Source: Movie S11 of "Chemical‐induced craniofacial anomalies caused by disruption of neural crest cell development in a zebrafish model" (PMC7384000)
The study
The authors expose wild-type zebrafish embryos (RIKEN WT) to 12 chemicals known as teratogens in mammals, and examine the head skeleton, eyes, otic vesicles, heart and the expression of neural crest genes.

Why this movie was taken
It is one of a set of heart recordings, one per treatment plus untreated and DMSO (vehicle) controls. This embryo was treated with phenytoin (PHT, an antiepileptic drug; stated exposure 200 µM, dissolved in DMSO). Embryos were dechorionated, exposed from 4 hours post fertilization (hpf) with medium replaced daily, and filmed for the heart at 72 hpf. Single panel, live bright-field view under a stereomicroscope; the set's first caption says samples were embedded in 3% methylcellulose. There is no fluorescent marker or stain. The zebrafish heart has one atrium and one ventricle; the authors measured their size at maximum diastole and counted beats in a 10-second window. No clock or scale bar is visible in the frames supplied; the frame interval is not stated.

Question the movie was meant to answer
What are the form and beating of the heart in an embryo exposed to phenytoin, to be compared with controls?

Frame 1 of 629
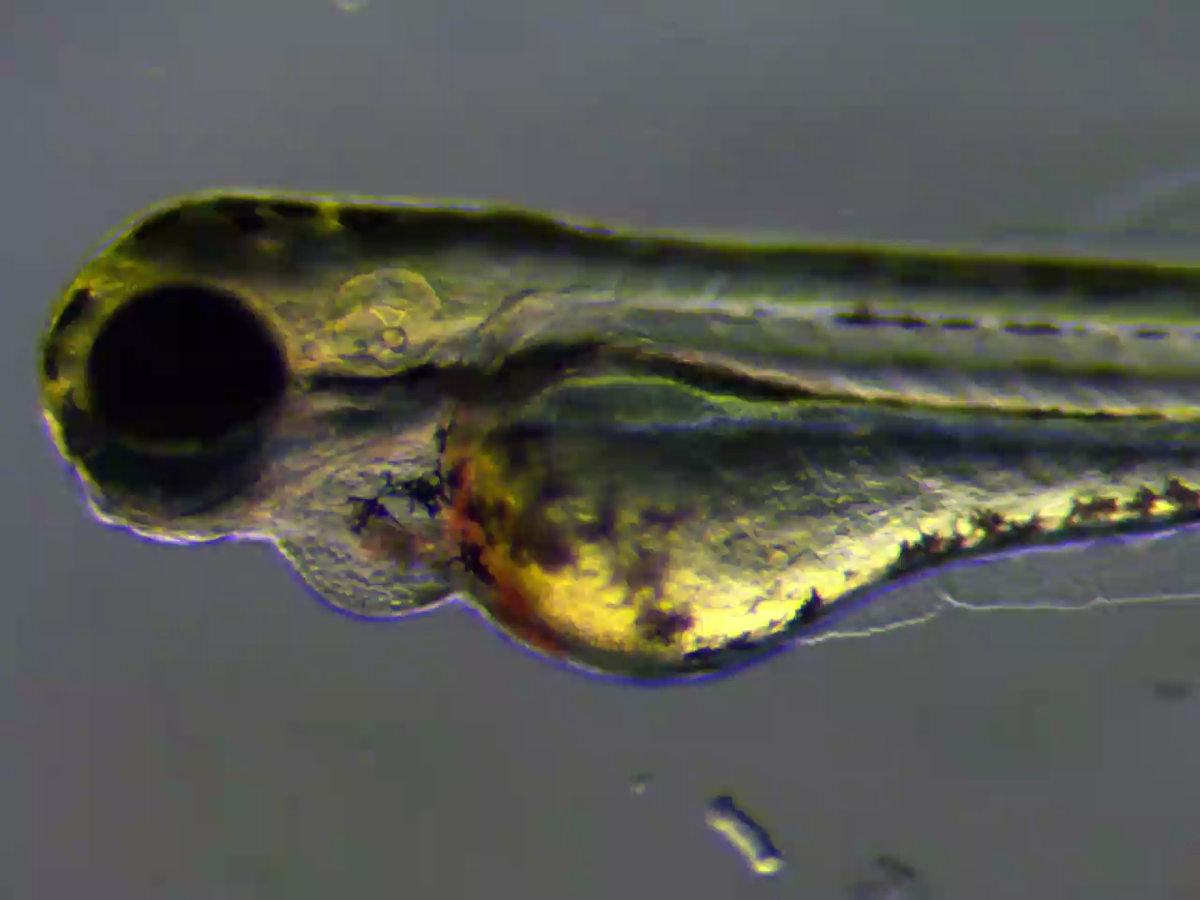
The heart of this 72 hpf embryo sits in the pericardial cavity, below and behind the eye and against the front of the yolk. Normally, pacemaker cells at the venous inflow start each beat; excitation crosses the atrium, slows at the atrioventricular canal, then sweeps the ventricle, so the chambers contract in sequence and valves keep blood moving forward. Veins crossing the yolk return blood to the atrium, and the ventricle ejects it toward the gill arches and aorta. Phenytoin blocks voltage-gated sodium channels in mammals and can affect other cardiac channels, so it could alter rate or conduction directly, while exposure since 4 hpf could also disturb how the heart was built.

Circulating red cells have formed and reached the heart region: haemoglobin colours the anterior yolk margin, where venous blood enters, and a fainter patch inside the pericardium, probably blood in a chamber. The pericardium bulges below the jaw, with a notch separating it from the yolk, which suggests mild fluid accumulation, though a control is needed to judge that. Melanophores overlie part of the heart and chamber walls are indistinct. The pigmented eye and otic vesicle show that organ formation has advanced broadly. One frame cannot reveal beating, rate or flow.

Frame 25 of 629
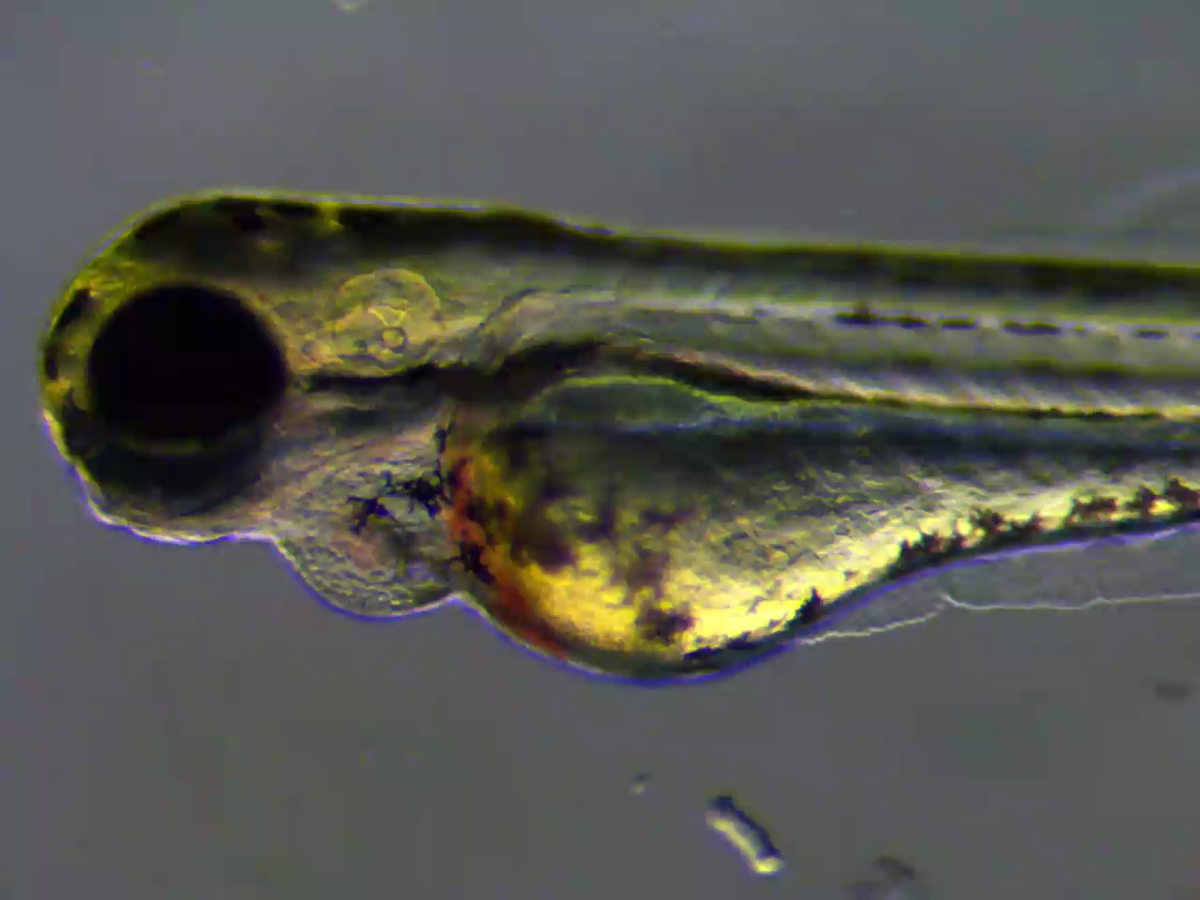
The heart completes one forward passage of blood: the chamber by the yolk empties, the chamber ahead of it fills, and that chamber then ejects. Haemoglobin tint first reaches from beneath the melanophores back to the yolk margin. Within about eight frames the rear part pales while the front part becomes a dense, compact patch, as expected when an atrium near the venous inflow contracts into a ventricle ahead of it. The picture then barely changes because the recording repeats almost the same image from about frame 11 to 23, so the pause is not a physiological one. In the last view the patch has shrunk to an oblique forward streak with a greyish area behind it, which is what ventricular ejection would leave. The walls are too indistinct to outline the chambers, and twisting of the heart could contribute.

This back-to-front order means that pacemaking and sequential contraction persist despite phenytoin. Any sodium-channel block has therefore not silenced the heart, though a lowered rate or slowed conduction remains possible. The pericardial outline holds steady, so the suspected fluid is a standing condition, not something building up over this beat.

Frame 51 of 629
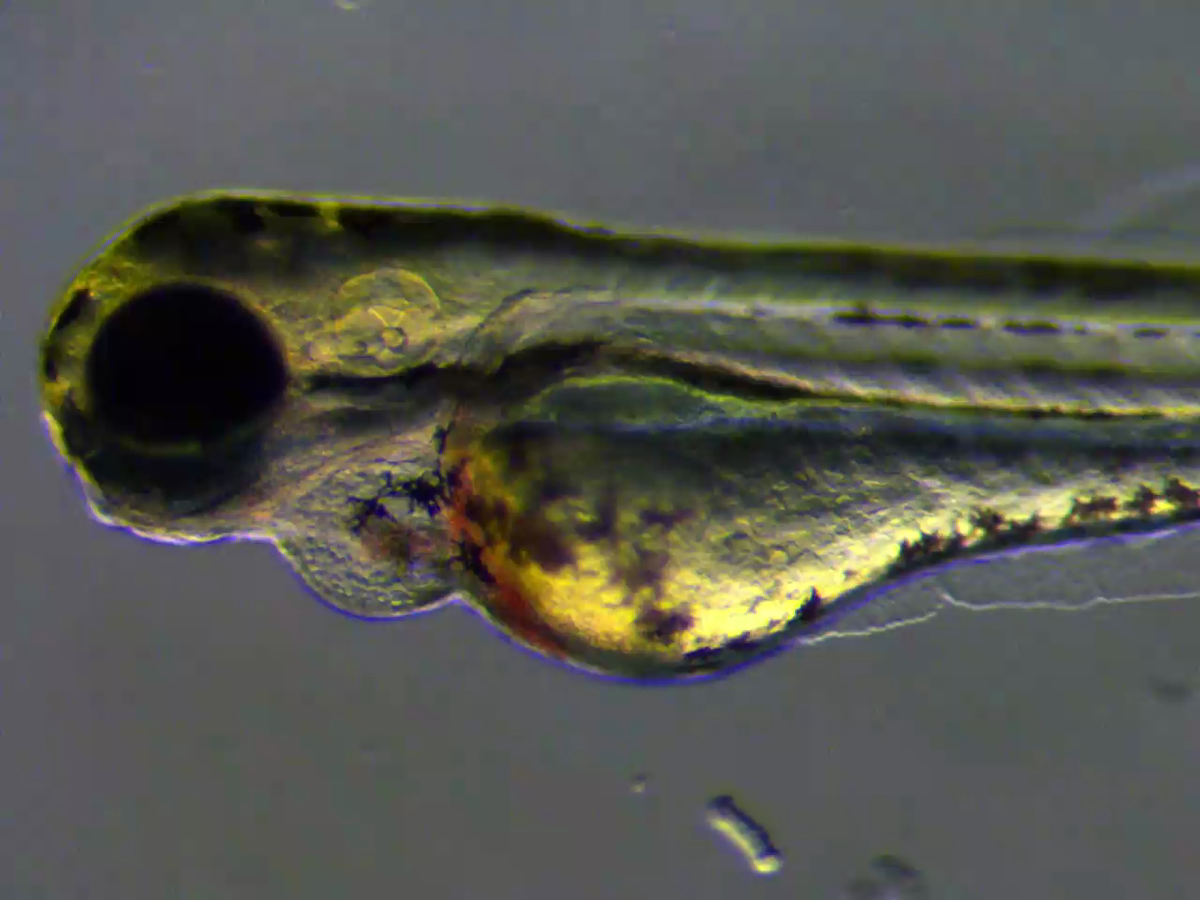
The heart goes from the end of an ejection into a long refilling phase. At first only a pale oblique streak of haemoglobin remains ahead of a greyish, probably contracted ventricle, and the part next to the yolk is pale too. From about ten frames into the interval tint returns in that rear part, then extends forward, and by the end a darker patch stretches from beneath the melanophores back toward the yolk margin. This is what venous return into a relaxed atrium, with blood passing on into a relaxing ventricle, would produce.

No second contraction occurs here, so the long filled stretch is one continuous diastole. Blood keeps gathering in the front chamber during it, so the ventricle fills gradually before any further atrial emptying is seen. The melanophores keep their shape and place while the blood beneath them shifts, so they probably lie in the overlying skin or pericardial wall rather than on the beating muscle. That also argues against whole-body movement as the cause. The pericardial bulge is unchanged.

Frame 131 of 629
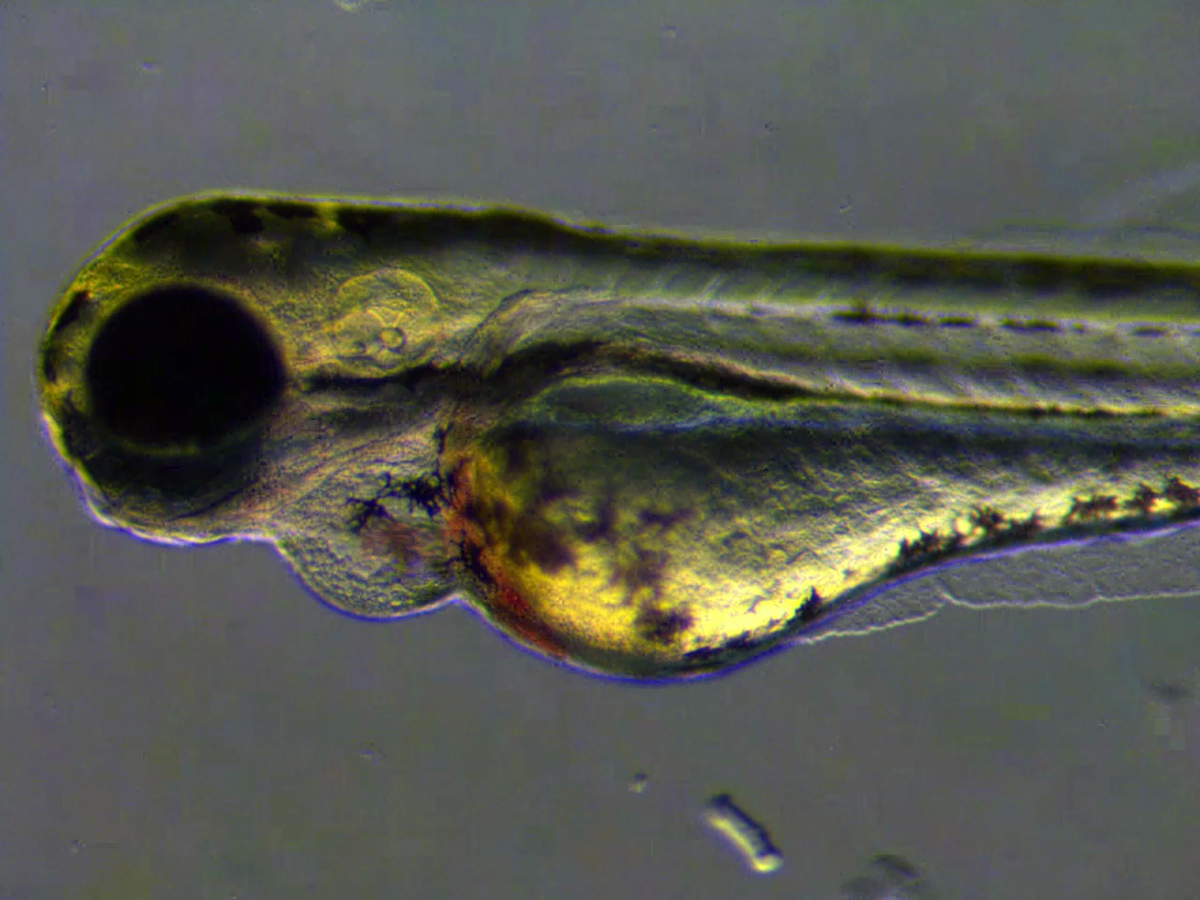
The heart goes on cycling in a repeatable pattern. The blood-filled region near the yolk is tinted at first, pales with only a faint forward tint left, refills and stays tinted, pales again in the same way, and is tinted once more at the end. The front chamber is fullest just before each clearing, at about frames 69 and 111, so the two beats are about 42 frames apart. Similar filling and emptying in both suggest a steady rhythm, with pacemaker cells driving coordinated contraction rather than fibrillation-like quivering. No extra clearing falls between them, so the heart spends most of each cycle filled.

Blood remains along the anterior yolk margin throughout, so venous blood stays available to refill the atrium, and the repeated refilling shows that the heart relaxes between contractions. How much the ventricle ejects cannot be judged, since its wall is not resolved. The eye, otic vesicle and pericardial outline hold still, so the changes come from the heart itself, and the suspected mild oedema has not visibly grown.

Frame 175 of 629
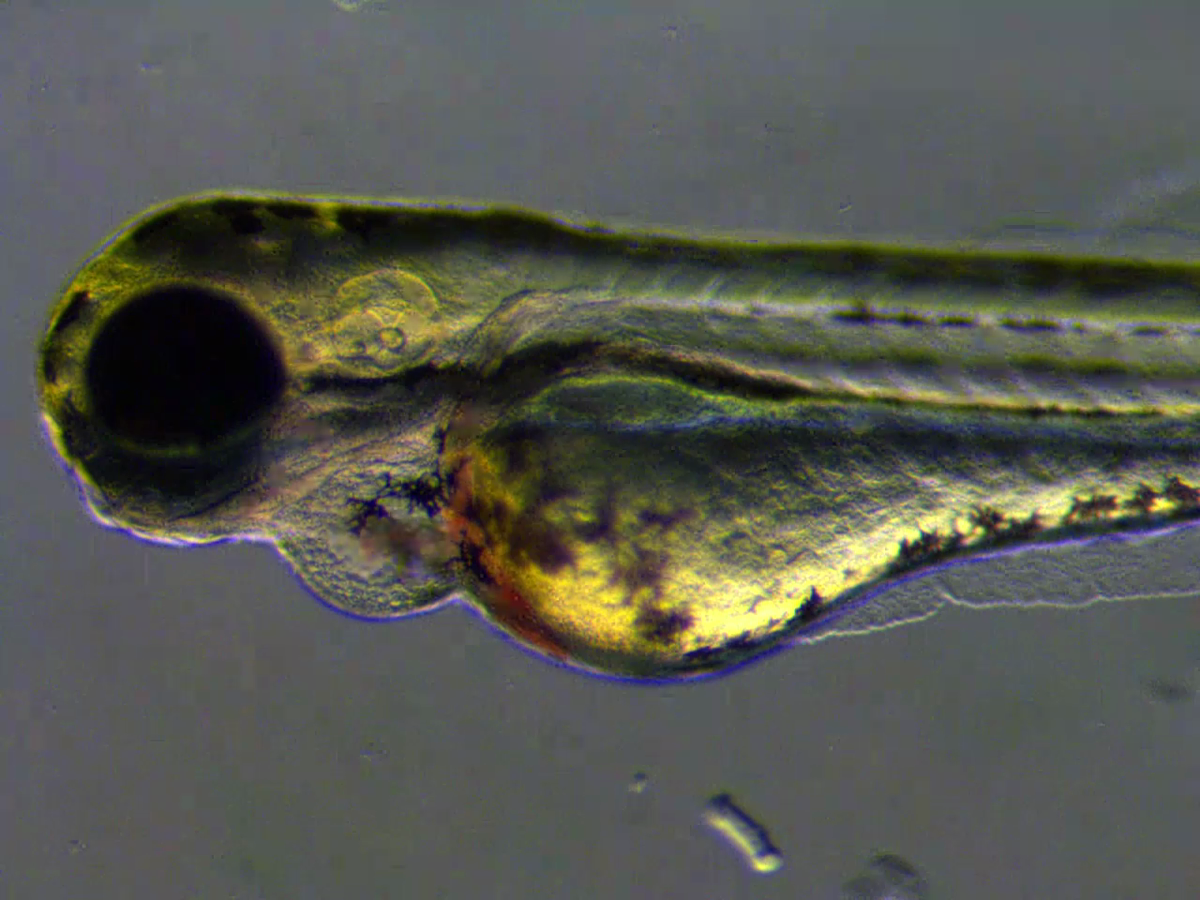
The heart makes one full beat: it finishes filling, ejects, and begins to refill from the yolk side. Haemoglobin tint persists beneath the melanophores and deepens over the first half of the interval, probably as the relaxed ventricle goes on loading. The part against the yolk then pales, and within a few frames the front patch is lost too, leaving a faint forward streak ahead of a greyish, probably contracted wall. About ten frames later tint reappears next to the yolk, and by the end it reaches forward under the melanophores. This fits atrial emptying, ventricular ejection and venous refilling in turn, although a tilt of the heart during contraction could produce part of the shift.

This clearing follows the previous one by about 42 frames, so the rhythm is holding. The rear part empties just before the front part, as it would if excitation still reached the ventricle from the atrium across the atrioventricular canal. That argues against gross loss of coordination under phenytoin. The pericardial bulge and the blood along the yolk margin are unchanged, so neither fluid nor venous pooling is visibly increasing.

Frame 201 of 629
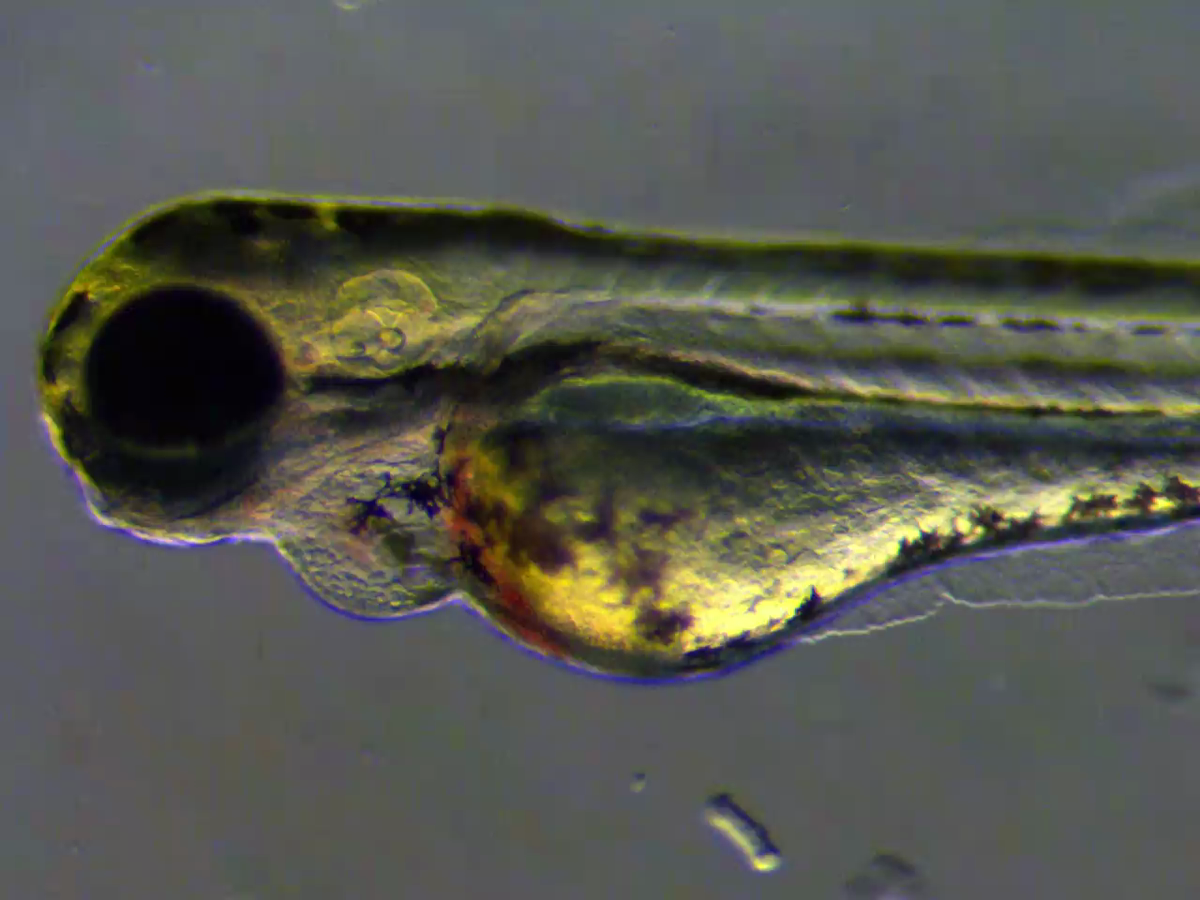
The heart has emptied most of the blood from the compact chamber beneath the melanophores, which is what contraction of that chamber would do. The haemoglobin tint stays there through most of the interval with only small changes in shape. The part next to the yolk then pales while the front patch becomes dense, and two frames later the front patch drops to a thin forward streak with a pale, greyish area behind it. The tint is lost within about four frames, so the emptying itself is brisk. The long filled stretch before it is a single diastole, with no beat hidden inside it.

The order fits an atrium giving its last push of blood to the ventricle, which then ejects, probably through the outflow tract toward the gill arches. The outflow is not resolved, however, and a twist of the heart could also hide blood. The near-clearing suggests that phenytoin has not abolished contractile force, though it cannot give an ejection fraction. The overlying melanophores and pericardial outline stay still, and blood remains at the yolk margin for the next filling.

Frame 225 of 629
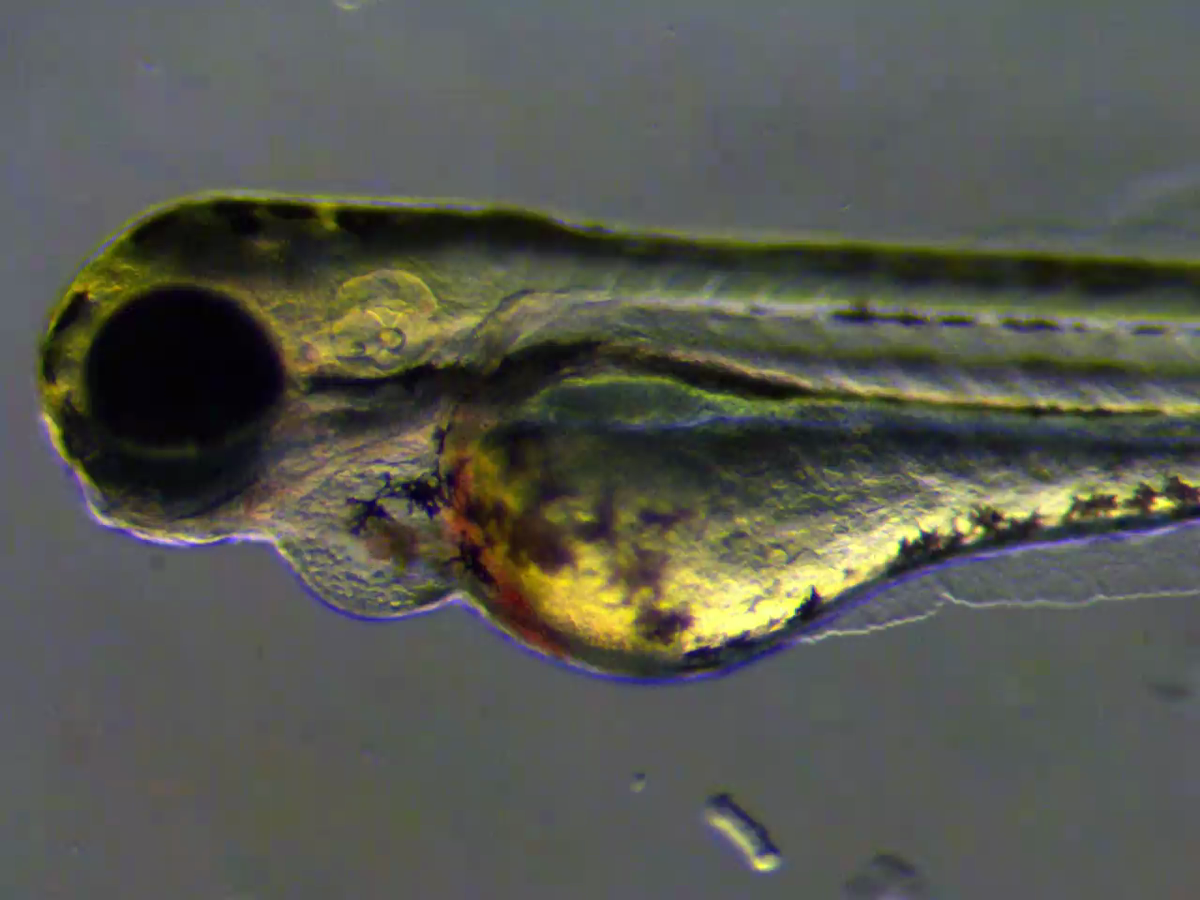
The heart refills after the near-emptying seen at the end of the last interval, and the blood appears in an order that matches forward flow. The chamber region beneath the melanophores stays pale for about ten frames, with only a faint forward streak of haemoglobin. Tint then builds in the part against the yolk and remains there for several views. By the end it forms a compact patch farther forward, with a paler zone between it and the yolk. Venous return filling a relaxed atrium, with blood passing on into the relaxing ventricle, would produce this order, although the valves and chamber walls are not resolved.

All of this belongs to one beat, so emptying gives way to refilling in roughly a quarter of the cycle of about 44 frames. The loss of tint was therefore ordinary systole and not lasting arrest or failed venous supply, and under phenytoin the muscle still relaxes enough to accept blood. The front chamber gains blood without an abrupt step here, which fits gradual filling better than a strong atrial push. The pericardial bulge is unchanged.

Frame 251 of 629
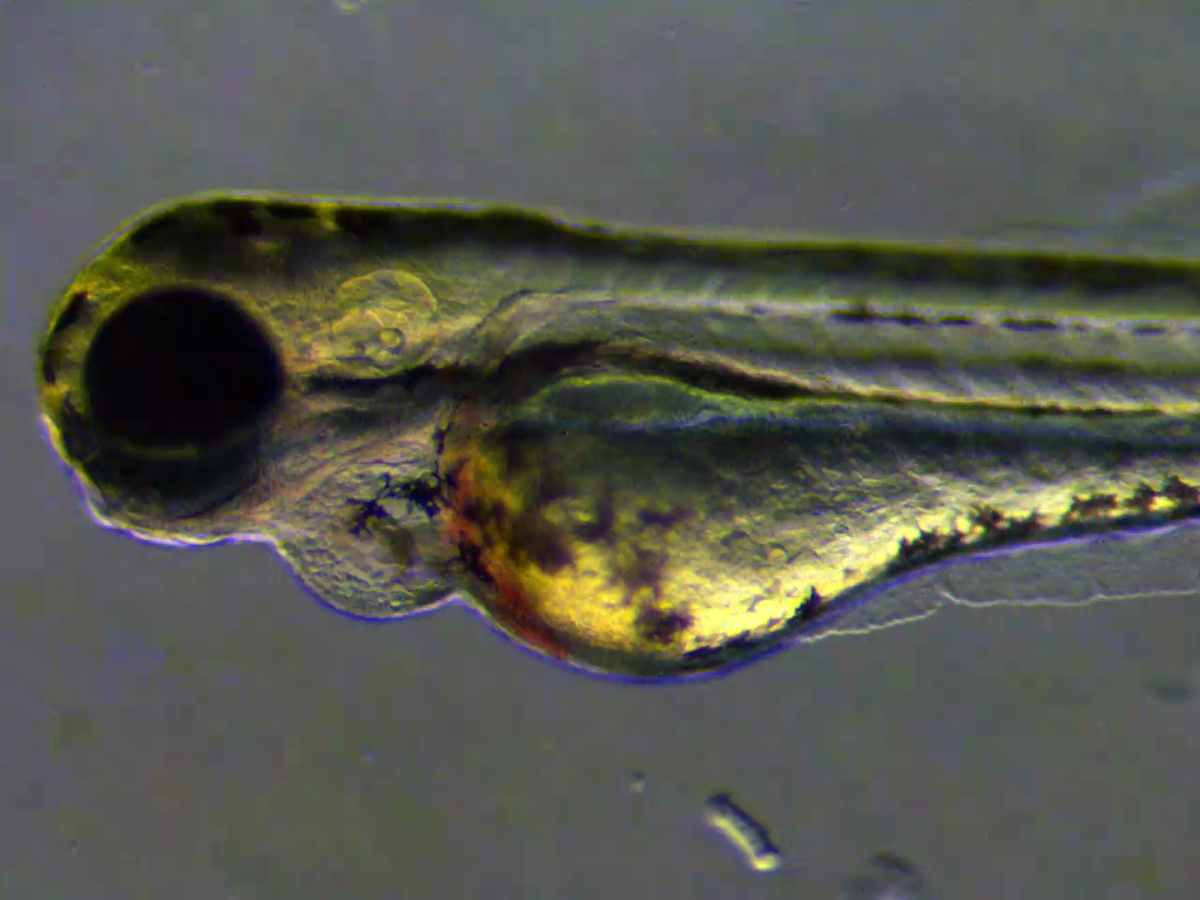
The heart goes through another near-complete emptying, and blood leaves it from back to front. The compact haemoglobin patch beneath the melanophores persists through most of the interval, briefly reaching back toward the yolk before drawing forward again. It then fades to a thin forward streak and is almost gone in the last view. Ventricular contraction pushing blood toward the outflow tract would leave the last tint at the front in this way, although the outflow itself is unresolved and rotation of the heart could hide some blood.

A greyish area remains where the tint was lost, as it did in the earlier emptying. It is probably contracted, blood-poor heart wall, though overlying tissue could contribute. The repeat suggests that strong emptying under phenytoin is a recurring part of the cycle and not a single unusual beat. Blood still lines the yolk margin, so a lack of venous supply is an unlikely cause, and the pericardial bulge is unchanged.

